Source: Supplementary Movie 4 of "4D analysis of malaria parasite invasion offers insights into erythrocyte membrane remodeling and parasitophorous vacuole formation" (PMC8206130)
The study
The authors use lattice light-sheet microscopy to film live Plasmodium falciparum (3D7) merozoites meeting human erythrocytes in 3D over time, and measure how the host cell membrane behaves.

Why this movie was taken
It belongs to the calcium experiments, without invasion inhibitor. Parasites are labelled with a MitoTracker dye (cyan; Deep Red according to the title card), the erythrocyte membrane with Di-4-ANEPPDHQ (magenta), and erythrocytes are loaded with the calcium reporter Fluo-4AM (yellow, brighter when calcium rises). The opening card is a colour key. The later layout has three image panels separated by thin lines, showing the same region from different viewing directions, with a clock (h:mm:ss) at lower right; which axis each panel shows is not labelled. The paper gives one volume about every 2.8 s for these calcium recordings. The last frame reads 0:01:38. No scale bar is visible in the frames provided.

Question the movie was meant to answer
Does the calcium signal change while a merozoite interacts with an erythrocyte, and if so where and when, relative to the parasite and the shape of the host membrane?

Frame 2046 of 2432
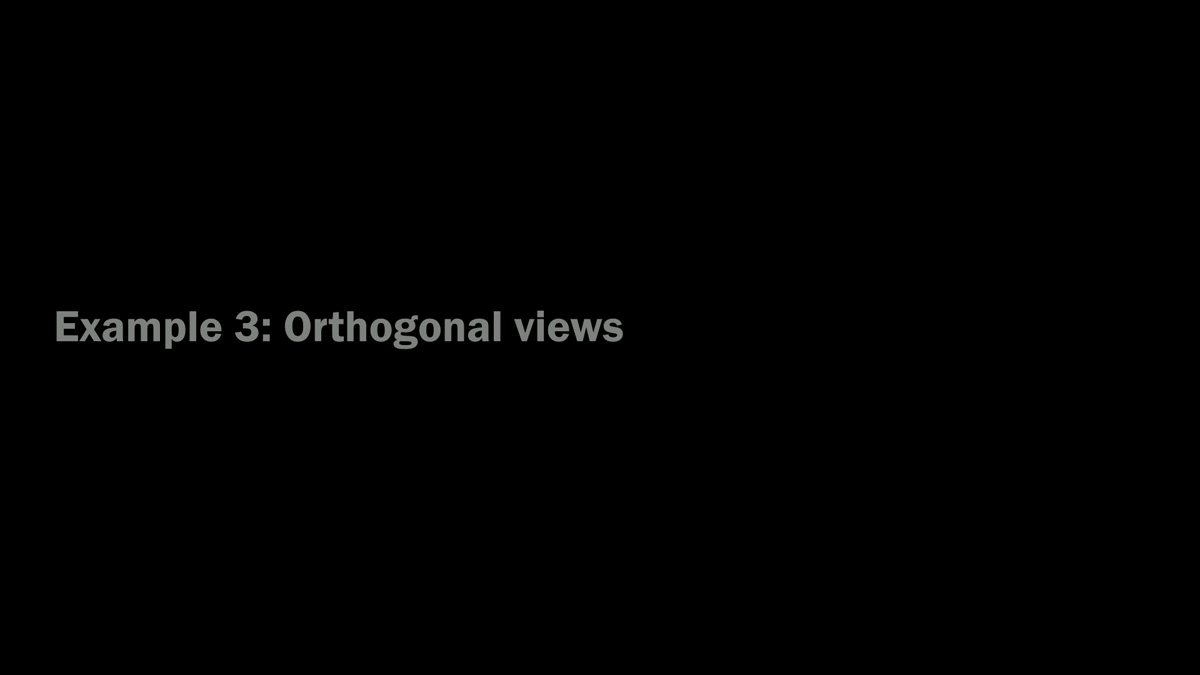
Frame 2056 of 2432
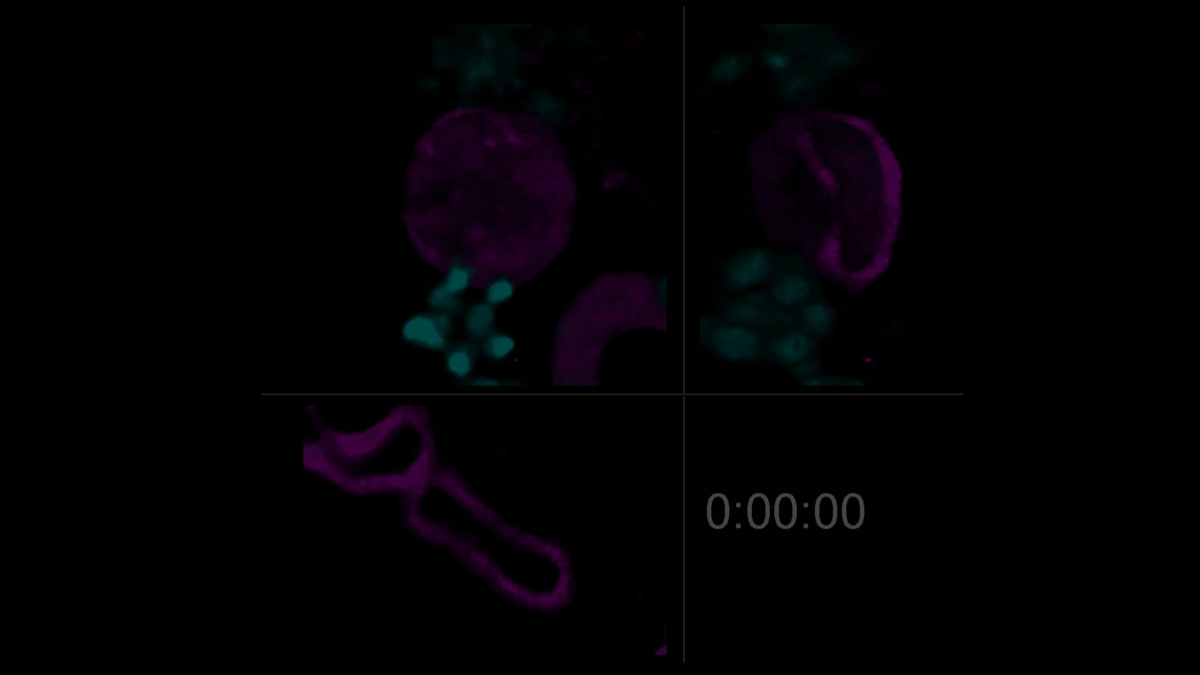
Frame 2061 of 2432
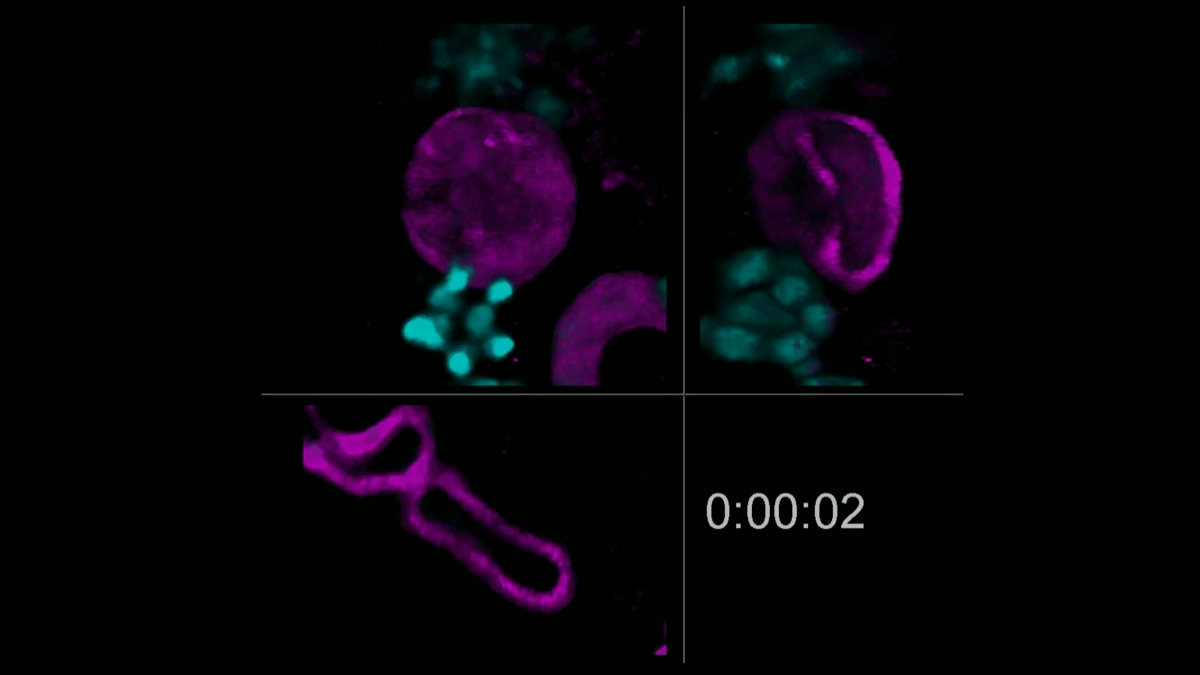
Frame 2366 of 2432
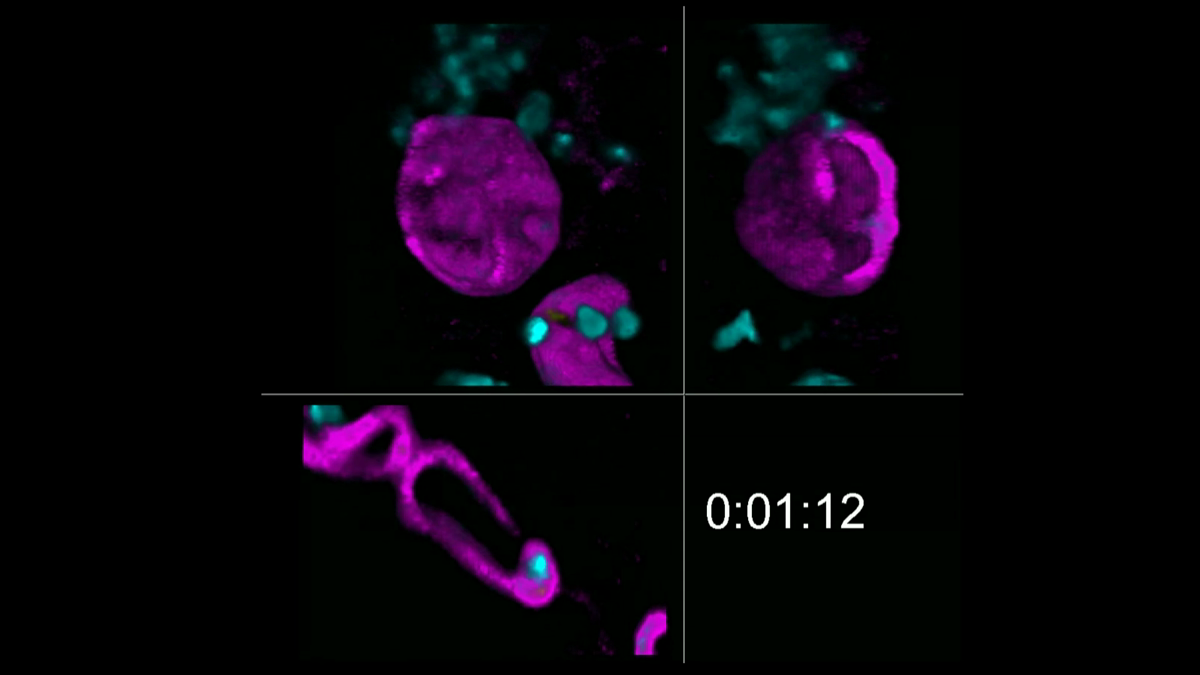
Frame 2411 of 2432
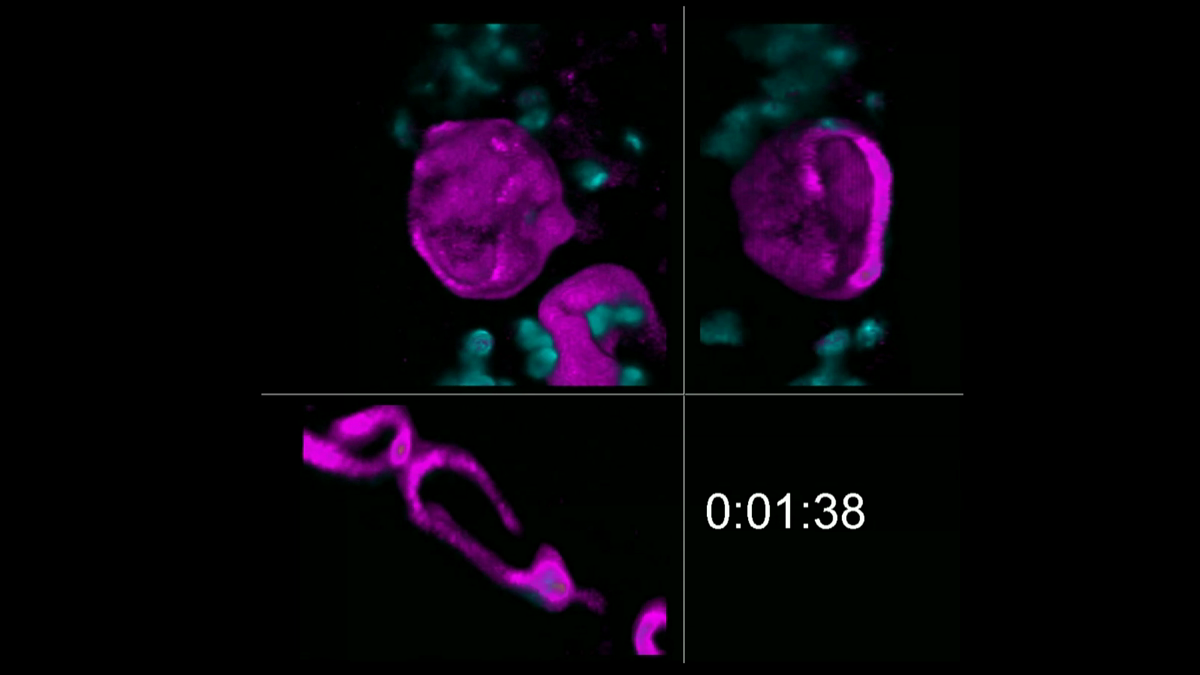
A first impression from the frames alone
Calcium seems to start while the membrane is still indented, slightly before the recoil named in the title. Seen: at 0:38 the merozoite sits in a deep hooked fold with a faint Fluo-4 trace at its inner end (note 12). In the next volume the fold has opened and the spot is several times brighter. In Example 2, note 8 reports bright Fluo-4 while the merozoite is still in its pit. Inference: the calcium event, or the apical opening behind it, may trigger release of the fold rather than result from it. Recoil could then be a mechanical consequence of a step that ends parasite pulling. Volumes are about 2.8 s apart and are not recorded at one instant, so order is suggested, not proven.

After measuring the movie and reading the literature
Calcium spot can appear before dent relaxes
In two of three filmed malaria invasions the calcium spot at the parasite tip is already visible while the red cell is still dented, one time step before the dent springs back; the paper draws this order in a supplementary figure, a 2015 study had already timed the spot to the end of denting, and whether one event causes the other is untested.

First, what cannot be answered. Whether the calcium event causes the dent to spring back is untested: the needed sub-second imaging and blocking experiments are not in these movies. One of the three examples does not show the proposed order.

Before a malaria merozoite enters a red cell it dents the host membrane, the dent springs back (recoil), and a calcium-dye spot flashes at the parasite tip. The title says this happens during recoil; the first reader suspected it starts earlier.

In two of three examples the spot is already there in the last dented volume. In Example 3 at 0:38 the parasite lies in a hooked fold and a faint spot sits beside it: score 14, against at most 4 in the other images of that panel apart from the flux itself. It shows in one panel of three, and a similar colour appears once late in another panel. One volume later the fold is flat and the score is 156 to 249. Example 2 is stronger. Its clock runs from 17.5 to 20.07 s, yet the picture jumps only at 20.160 s, a multiple of 2.88 s. The earlier frames are therefore most likely one recorded volume, with a bright spot at the bottom of a pit that is gone in the next. In Example 1 the spot first appears with recoil, though it may have been hidden. None shows recoil first.

The order is not new. Supplementary Figure 3a labels panels 'Ca2+ flux + final deformation' and then 'Ca2+ flux + recoil', and the authors told reviewers that deformation is 'closely followed by Ca2+ flux and membrane recoil'. Supplementary Figure 2b leans the other way: its flux bar starts just after the deformation peak. A 2015 widefield study reported onset near the end of deformation, about 3.5 s before entry, lasting about 11 s (PMC4344246). With so long a signal and 2.88 s sampling, overlap with both stages is expected.

Host-cell calcium as the trigger is disfavoured: chelator-loaded red cells had normal timing before entry, although recoil was not scored. Under cytochalasin D the flash comes without an obvious deep pit in the frames viewed, so a deep dent seems unnecessary. Under R1 the spot was first seen with the membrane already drawn out, but one expected volume was not viewed. Pore opening ending the pull, or both following from one parasite programme, remain open.

What remains is a small correction to the title, for these examples only: the flux overlaps recoil but can begin in the dent, as the authors' supplement already shows.

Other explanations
Causal rivals (with the 25% above they sum to 100%). 1) Calcium rise in the red cell triggers release of the fold: about 5%. Against: BAPTA-AM-loaded erythrocytes had normal deformation and normal timing of all events leading up to invasion (PMC4344246). Limits: recoil was not scored, and BAPTA may not buffer inside a rhoptry.
2) Recoil starts first and brings on the signal, near the paper's wording 'upon the erythrocyte membrane recoil, the parasite releases Ca2+': about 15%. For: Example 1 and the bar position in Supp. Fig. 2b. Against: bright spot at the bottom of a pit in Example 2. An undetected start within the same volume is possible.
3) Opening and recoil are parallel outputs of one parasite programme: about 55%. Compatible with everything seen. Cytochalasin D shows the flux does not need a deep dent, but does not separate this from the opening ending the pull.
Rival to the order itself: rendering or mixed acquisition times, about 10%. Against: the image jumps only at clock 20.160 s; the gradual change at 1306-1346 shows jagged cut edges on foreground parasites, as a moving clip plane would give. For: the Methods passage read does not say whether membrane and Fluo-4 were recorded at one instant.

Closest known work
Nearest: PMC8206130 (opened, source): the same order is drawn in Supp. Fig. 3a. What is left as new: only the counts and display values for these movie examples, and the untested idea that the opening ends the pull.
PMC4344246 (passages opened): spot first appears near the end of deformation, 3.5 s before invasion, lasting 11.3 s; BAPTA-AM in erythrocytes leaves event timing normal; calcium-free medium with EGTA leaves deformation normal and gives no Ca2+ signals. Same timing; differs in two-dimensional widefield imaging with recoil not scored in the passages read.
PMC9712106 (passages opened): recoil is a dip in PAM before internalization, 'often concurrent with Ca2+ flux'; parasites lacking Rh5 deform but do not invade. Onset and recoil are not ordered in the passages read.
PMC2816683 (not opened; search hit only): calcium inside merozoites, by its abstract a different signal.

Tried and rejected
Blending of volumes in Example 2: judged unlikely, since the image jumps only at clock 20.160 s. Display noise for the faint Example 3 spot: rejected by the same score in the other images of that panel, although the lower-left panel gave one late spot (2386) that I did not explain. Three-colour unmixing bled from cyan and was replaced by min(R,G)-B; that score works poorly in Example 2, so bright yellow-white pixels were counted. Not done: calibrated brightness, pit-depth curve, viewing Movie 1, viewing the R1 volume expected at 51.84 s, opening Figs. 1, 2, 4, 5 and 6 as images.

